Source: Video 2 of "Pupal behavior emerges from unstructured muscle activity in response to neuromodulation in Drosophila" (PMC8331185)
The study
The authors image calcium in the body wall muscles of living, intact Drosophila pupae, at single-muscle resolution, to describe the pupal ecdysis sequence, a series of movements made inside the puparium at the start of metamorphosis, and to test how neuromodulatory neurons affect it.

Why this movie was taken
It is part of the basic description of muscle activity in phase 1 (P1) of the sequence, in an unmanipulated hlk>GCaMP6s animal. The muscles express the calcium sensor GCaMP6s (shown in grey, brighter when calcium rises). The puparium was made transparent with thiodiethanol and the pupa filmed from the dorsal side on an epifluorescence stereomicroscope. Single panel; the white line appears to outline the animal (not explained). Which end is anterior is not labelled. Printed text gives the bout number and, at times, the authors' name for the movement; a bout is a run of muscle activations between pauses. Sampled at 2 Hz, played at 10 fps; the printed clock runs from 0 to 49 s, and file frames are repeated. Scale bar 250 µm.

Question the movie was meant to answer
Which dorsal muscles become active during P1, where on the body, on which side, and when?

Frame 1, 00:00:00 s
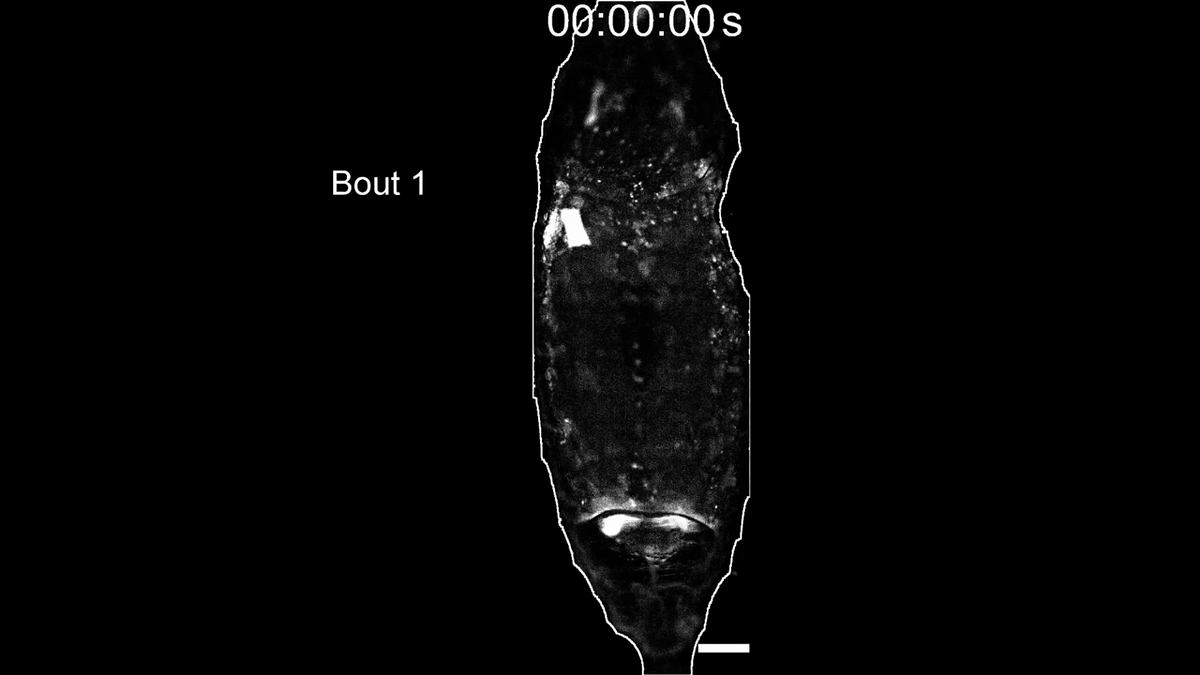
The pupa here still moves with body wall muscles largely carried over from the larva, repeated segment by segment and mirrored left and right. In fly muscle, motor neurons release glutamate, the fiber depolarizes, and calcium enters and leaves internal stores to drive contraction; GCaMP6s therefore reports which muscles the nervous system is recruiting. From other work, ecdysis triggering hormone starts the pupal sequence and acts on peptidergic neurons that modulate the motor circuits. Coordinated contractions then reshape and shift the pupa inside its rigid puparium, leading to head eversion. This movie asks how P1 recruits the dorsal muscles across segments and sides.

At the start of bout 1, activity is local and one-sided. One block-shaped dorsal muscle is intensely bright, with a second bright patch just lateral to it, while its counterpart across the midline is dark. Most of the long trunk shows only faint, speckled signal, so most dorsal muscles are at low calcium. The active segment is probably toward the anterior, if the clear space beyond the curved body edge at the far end is the posterior gap. The glow along that edge could be active muscle, but may be light reflected at an air or fluid boundary. No direction of spread can yet be judged.

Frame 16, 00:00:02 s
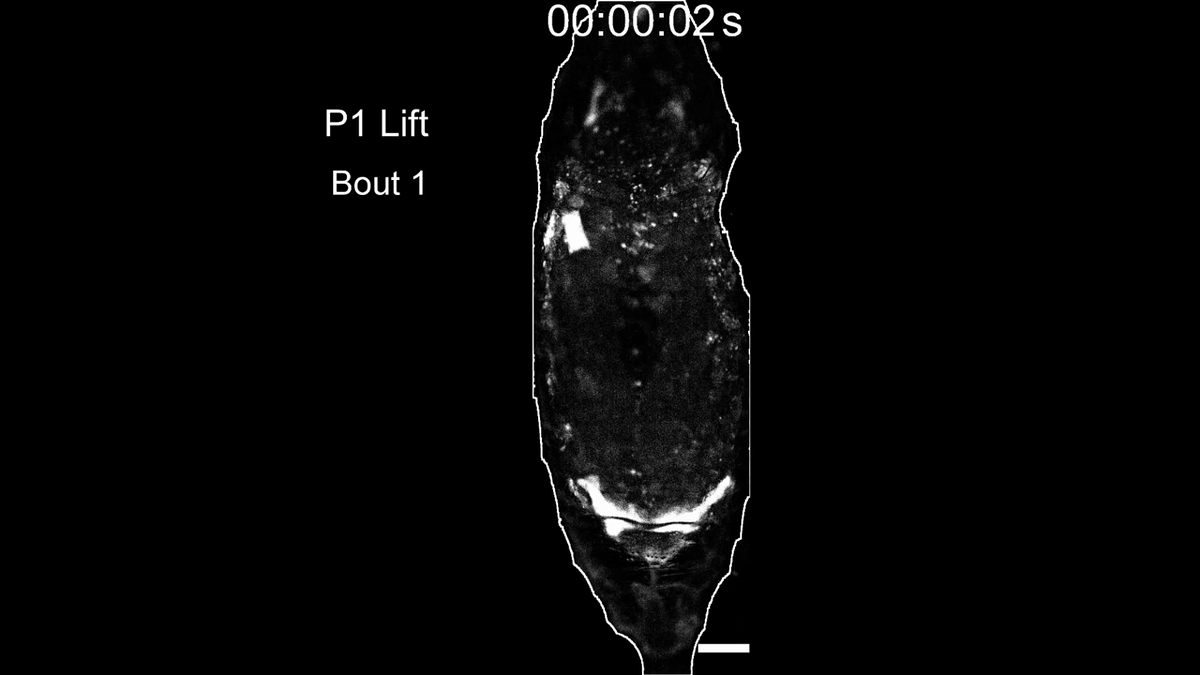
The pupa performs what the authors label the P1 Lift by recruiting dorsal muscles at the presumed posterior end on both sides. GCaMP6s rises first along one flank, on the same side as the active anterior muscle; the opposite flank follows within about a second. By 2 s both form a bright U along the body edge, suggesting bilateral motor drive with staggered onset rather than strictly one-sided activation.

Calcium-driven shortening is probably reshaping the terminal segments: the arched edge flattens and dips at its centre as the signal rises, and midline landmarks shift slightly toward that end. A dorsal view cannot show the lift itself, and tissue moving into focus could add brightness.

The anterior block muscle stays bright while most of the trunk between remains dark, so no wave has travelled through it. Some of the earlier glow at the edge therefore was probably muscle; the light beyond the edge may still be reflection.

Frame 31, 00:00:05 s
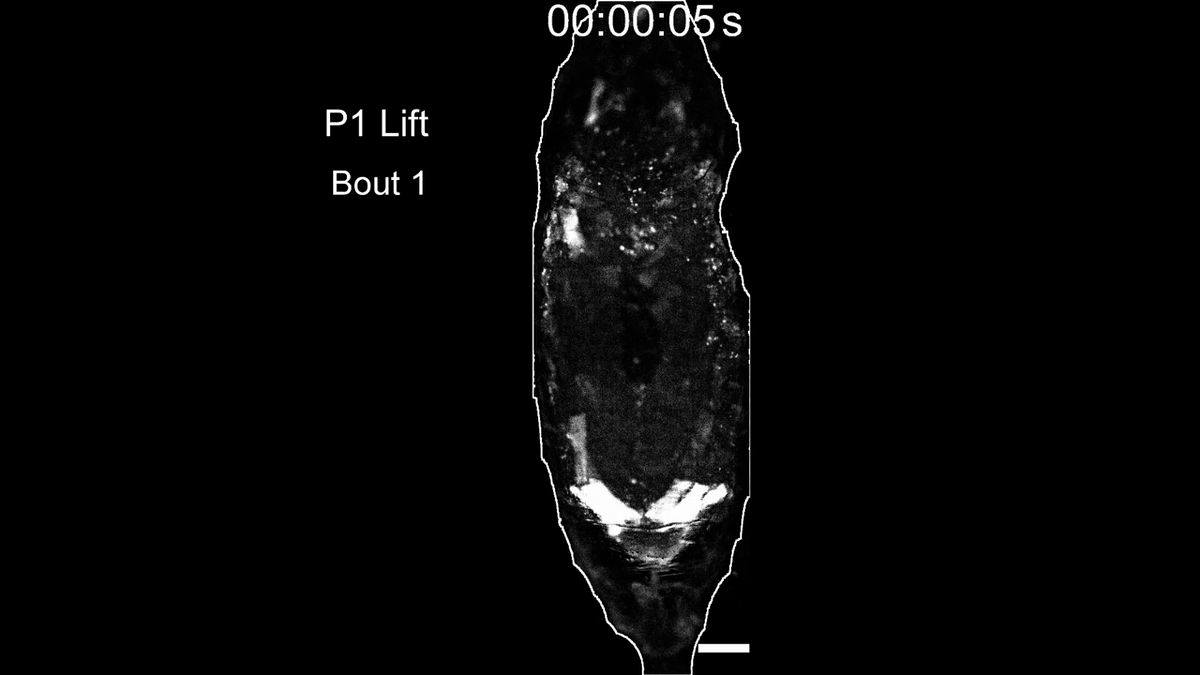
The lift now recruits more dorsal muscle in the terminal segments and reaches one segment farther forward, from presumed posterior toward anterior. The earlier U resolves into two muscle groups meeting near the midline: the flank that led fills in first, then separate oblique fibers brighten on the other. From about 4 s, a strap-like muscle in the next segment gains GCaMP6s signal on the leading flank. A much fainter counterpart appears opposite by 5 s, so the side bias persists.

The strap's gradual brightening with little displacement favours rising calcium over movement into focus. Motor drive is probably passing to the neighbouring segment while the terminal muscles stay active, though one step does not establish a full wave.

The anterior block muscle dims as its calcium falls, so it is not held active with the lift; it may be the tail of a contraction that began before the movie. The light beyond the body edge fades right against the edge on the lagging flank but not across the region behind it, so it could still be reflection or muscle.

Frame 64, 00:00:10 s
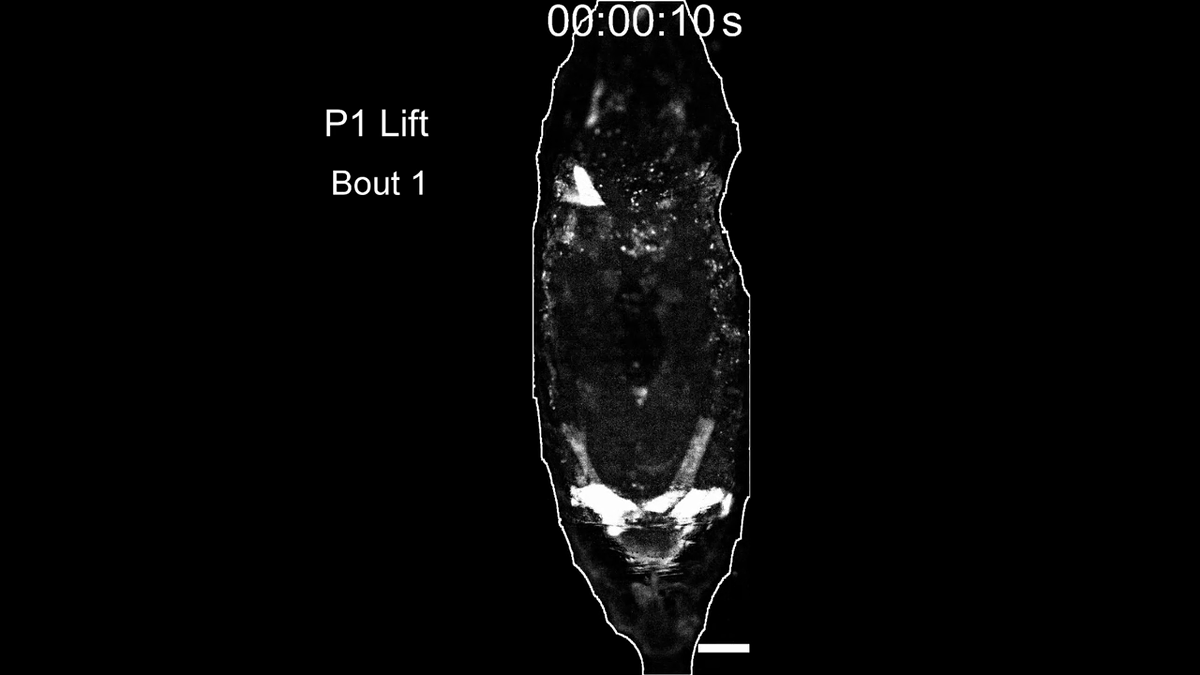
The lift holds its terminal muscles active while the next segment forward becomes bilateral, its two sides out of step. The leading flank's strap peaks at about 7 s, then loses calcium as its counterpart gains it, so by 10 s the side bias has reversed in this segment. A narrow oblique fiber just medial to the fading strap stays lit, suggesting that motor neurons recruit fibers within one hemisegment at different times. The terminal groups remain saturated, hiding any modest calcium change, but their altered outline near the midline suggests continued shortening. No comparable recruitment appears farther forward in the trunk.

Near the presumed anterior end, a triangular muscle just ahead of the fading block brightens from about 6 s and is intense by 8 s, with no matching response across the midline. Activity has therefore passed forward between neighbours on one flank. In other work, Phase I one-sided contraction waves run toward the anterior and alternate flanks (PMC5720592). This is probably the front of such a wave, begun before the movie and still finishing as the lift restarts the rear. A lateral-view P1 bout from this study likewise begins with anterior muscles fading while the lift rises. A separate anterior program remains possible.

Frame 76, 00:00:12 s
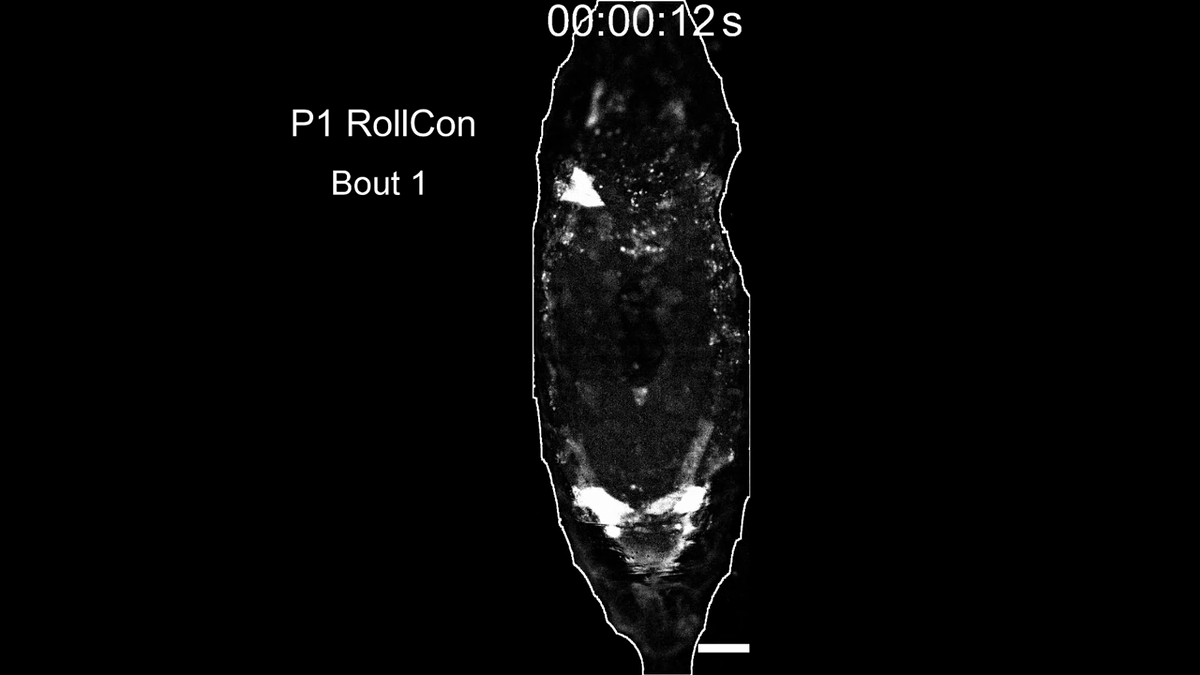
The pupa is passing from lift to the movement labelled P1 RollCon, presumably "rolling contraction", as recruitment at the presumed posterior end becomes asymmetric again. Both straps lose GCaMP6s signal, so their calcium is clearing as drive wanes. On the flank that trailed in the lift, the terminal group pulls in from its lateral edge and its medial oblique fiber dims below saturation, while the leading flank's group stays saturated. By 12 s a faint, tapering signal appears just forward of the retracted edge, lateral to the strap. It may be a newly recruited lateral muscle, the first hint of a one-sided forward contraction, but the body wall turning could also carry lateral tissue into view. Shortening, falling calcium and rotation could each explain the retracting edge.

Near the presumed anterior end, the bright triangle broadens laterally, still on one side only, suggesting added recruitment there. The trunk between stays quiet, so no travelling wave is evident yet.

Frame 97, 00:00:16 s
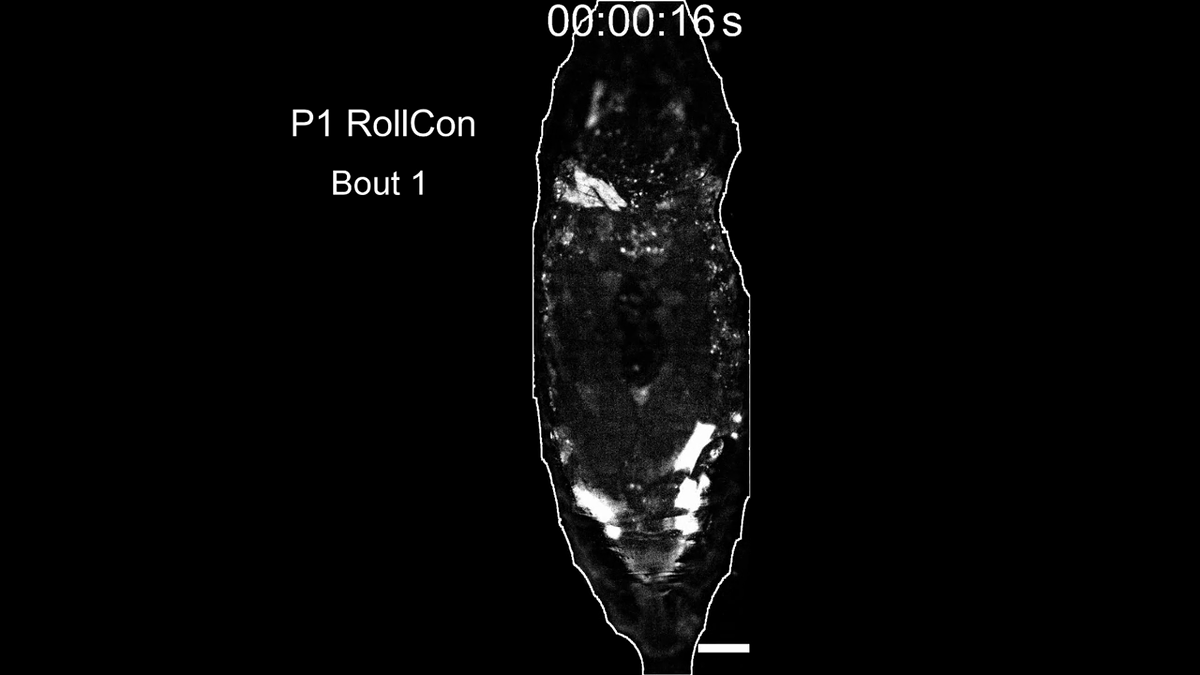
Rolling contraction now becomes clearly one-sided: the flank that trailed in the lift re-recruits its strap, one segment forward of the terminal group. GCaMP6s in that strap climbs from dim to saturated between about 13 and 14 s while its counterpart fades to background, so the drive that seemed to be waning returns on this side only. The strap then shortens and thickens, its rear end drawing forward, and a dark crease forms behind it, probably where the cuticle folds between segments.

In the terminal segments on the same flank, the lateral muscles stay saturated and stack lengthwise, while the medial oblique fiber loses calcium. This is probably selective drive to one side's longitudinal muscles, which would bend or roll the abdomen. The tapering lateral signal seen at 12 s fades as the crease forms, so it was probably not the start of sustained recruitment. The opposite terminal group begins dimming at its medial end.

Near the presumed anterior end, an oblique fiber medial to the triangle activates from about 14 s as the triangle dims, still on the opposite flank from the strap.

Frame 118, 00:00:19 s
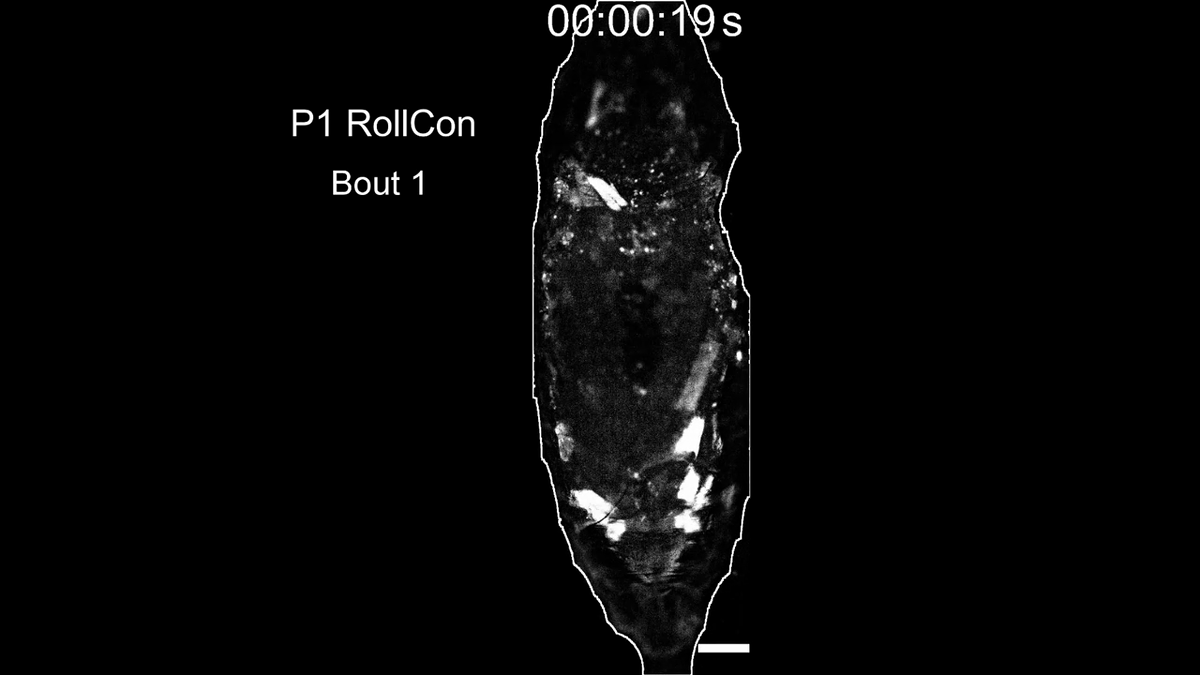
The rolling contraction now advances another segment forward on the same flank, the first clear evidence in this bout of a one-sided wave from presumed posterior to anterior. A strap in the next segment begins to gain GCaMP6s signal at about 19 s, roughly 6 s after its rear neighbour, while its counterpart stays dark. It lights up along its length and still looks long, so calcium is probably rising before much shortening.

The rear strap stays saturated and shortens further as its rear end draws forward, and the terminal muscles remain active. The wave therefore adds segments without releasing those behind, which could bend or roll the abdomen. The crease behind the rear strap lengthens toward the midline, and another cuts into the opposite terminal group, suggesting the deformation crosses the body.

That opposite group stays bright, and a lateral patch one segment forward of it brightens modestly, so this flank is not silent. Near the presumed anterior end, the triangle loses calcium while the medial oblique fiber stays intense.

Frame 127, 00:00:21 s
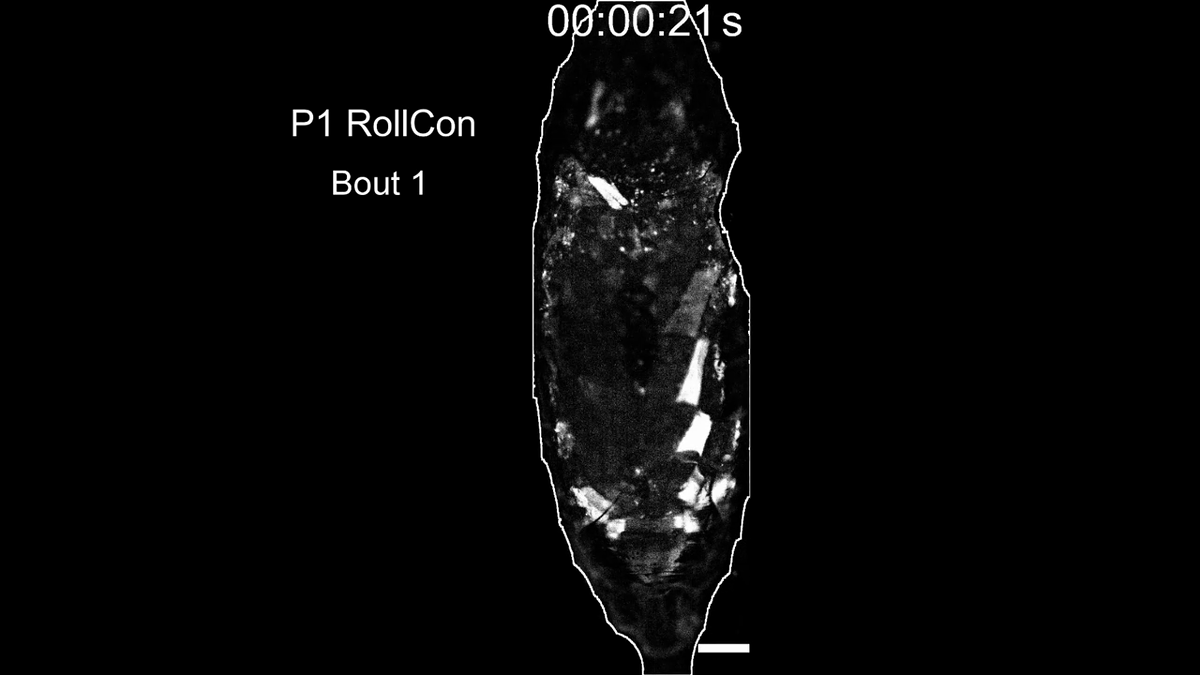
The rolling contraction carries on forward along the same flank and picks up speed. The second strap climbs to near saturation by about 20.5 s. Just as it does so, a broader muscle in the next segment forward begins to gain GCaMP6s signal, and it is plainly lit by 21 s. This step takes under 2 s, compared with about 6 s for the last, so segmental motor circuits are probably recruiting their anterior neighbours with shrinking delays. Counterparts across the midline show no matching rise, which keeps the wave one-sided.

The second strap narrows and its rear end is drawn forward, and the fully active strap behind it shifts the same way, suggesting that the segments pull on one another in series. Lateral to the terminal group, a dim muscle becomes intense by 20.5 s. Either it is newly recruited or the roll is turning it into view.

The medial terminal muscles on this flank and the opposite terminal group fall from saturation, so calcium may be starting to clear at the rear. The anterior oblique fiber stays active.

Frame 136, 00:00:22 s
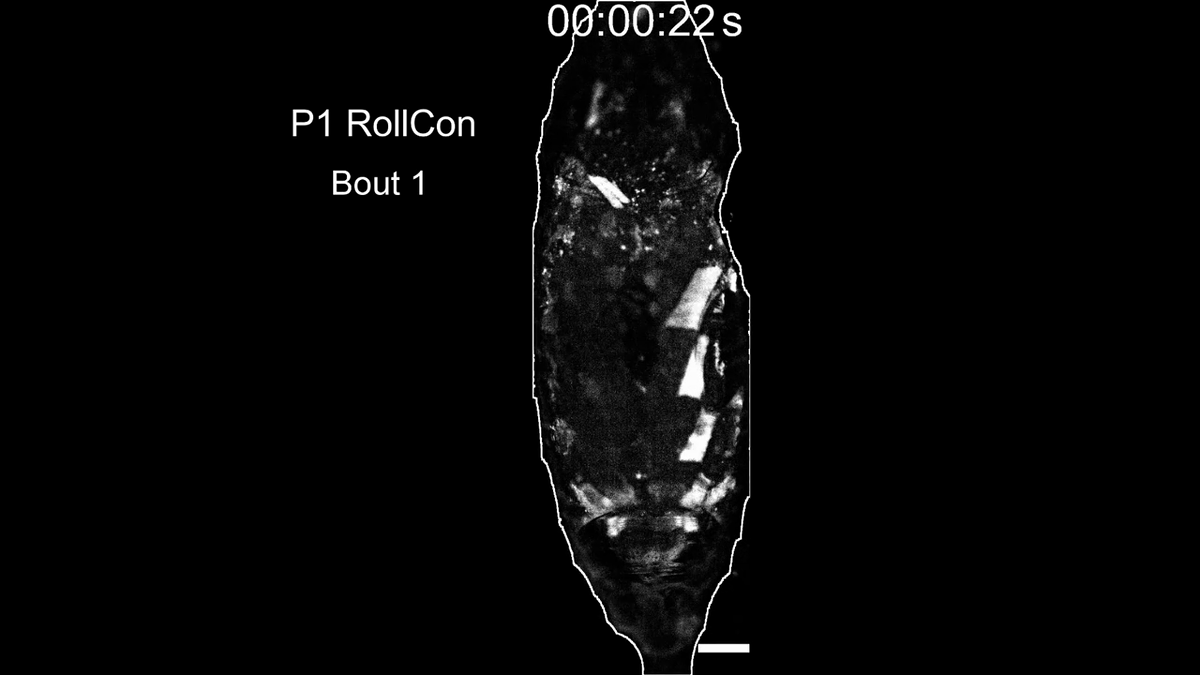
The rolling contraction now moves forward with release behind it. In the third segment of the wave, the broad muscle's GCaMP6s signal climbs to near saturation in just over a second, still with no match across the midline. Its rear edge and the second strap's shift forward, consistent with shortening.

Farther back, the first strap lengthens and narrows, and the crease behind it opens out. Signal begins to fall in patches in its forward half, so calcium is probably starting to clear as drive wanes, while pull from its neighbours may help stretch it. The earlier idea that the wave adds segments without releasing those behind therefore held only until now.

The terminal groups dim on both flanks, and their crease becomes an arc across the midline, suggesting that the terminal abdomen is less twisted. A faint medial fiber appears in the opposite group, either weakly active or exposed by the unfolding. The anterior oblique fiber stays active, though slightly dimmer.

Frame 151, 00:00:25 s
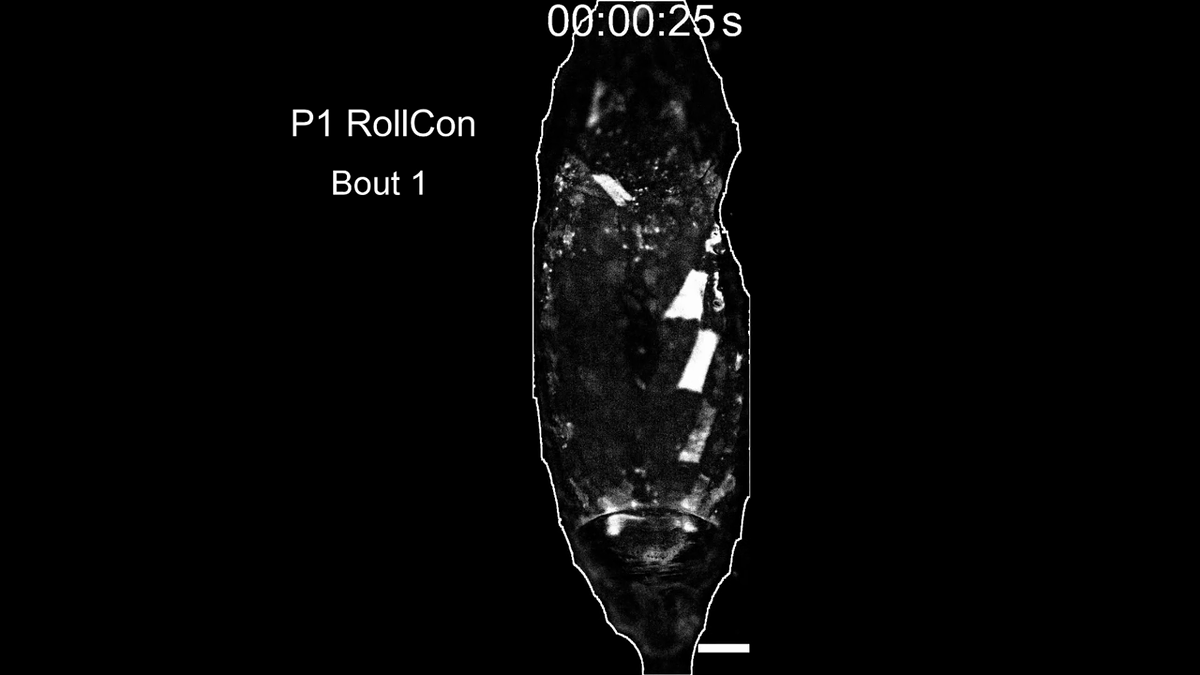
The front of the rolling contraction now stays in its third segment, which shortens strongly while the rear continues to release. The broad muscle there saturates by about 23 s. Its rear edge then draws forward and its forward, lateral end pulls back toward the midline, so it is contracting rather than only being towed. The neighbouring flank pulls inward as bright, curled outlines appear lateral to it, more likely body edge or reflection than a newly recruited muscle.

The second strap stays saturated but broadens at its forward end, becoming a full-width band. The roll or an unfolding crease has probably exposed fibers hidden earlier, although added recruitment is possible.

The first strap dims steadily, its forward half ahead of its rear, and both terminal groups fade further. Motor drive has probably ended there, with slow GCaMP6s decay lagging behind. Counterparts opposite the wave stay dark, and the anterior oblique fiber dims slightly. No fourth step is clear yet.

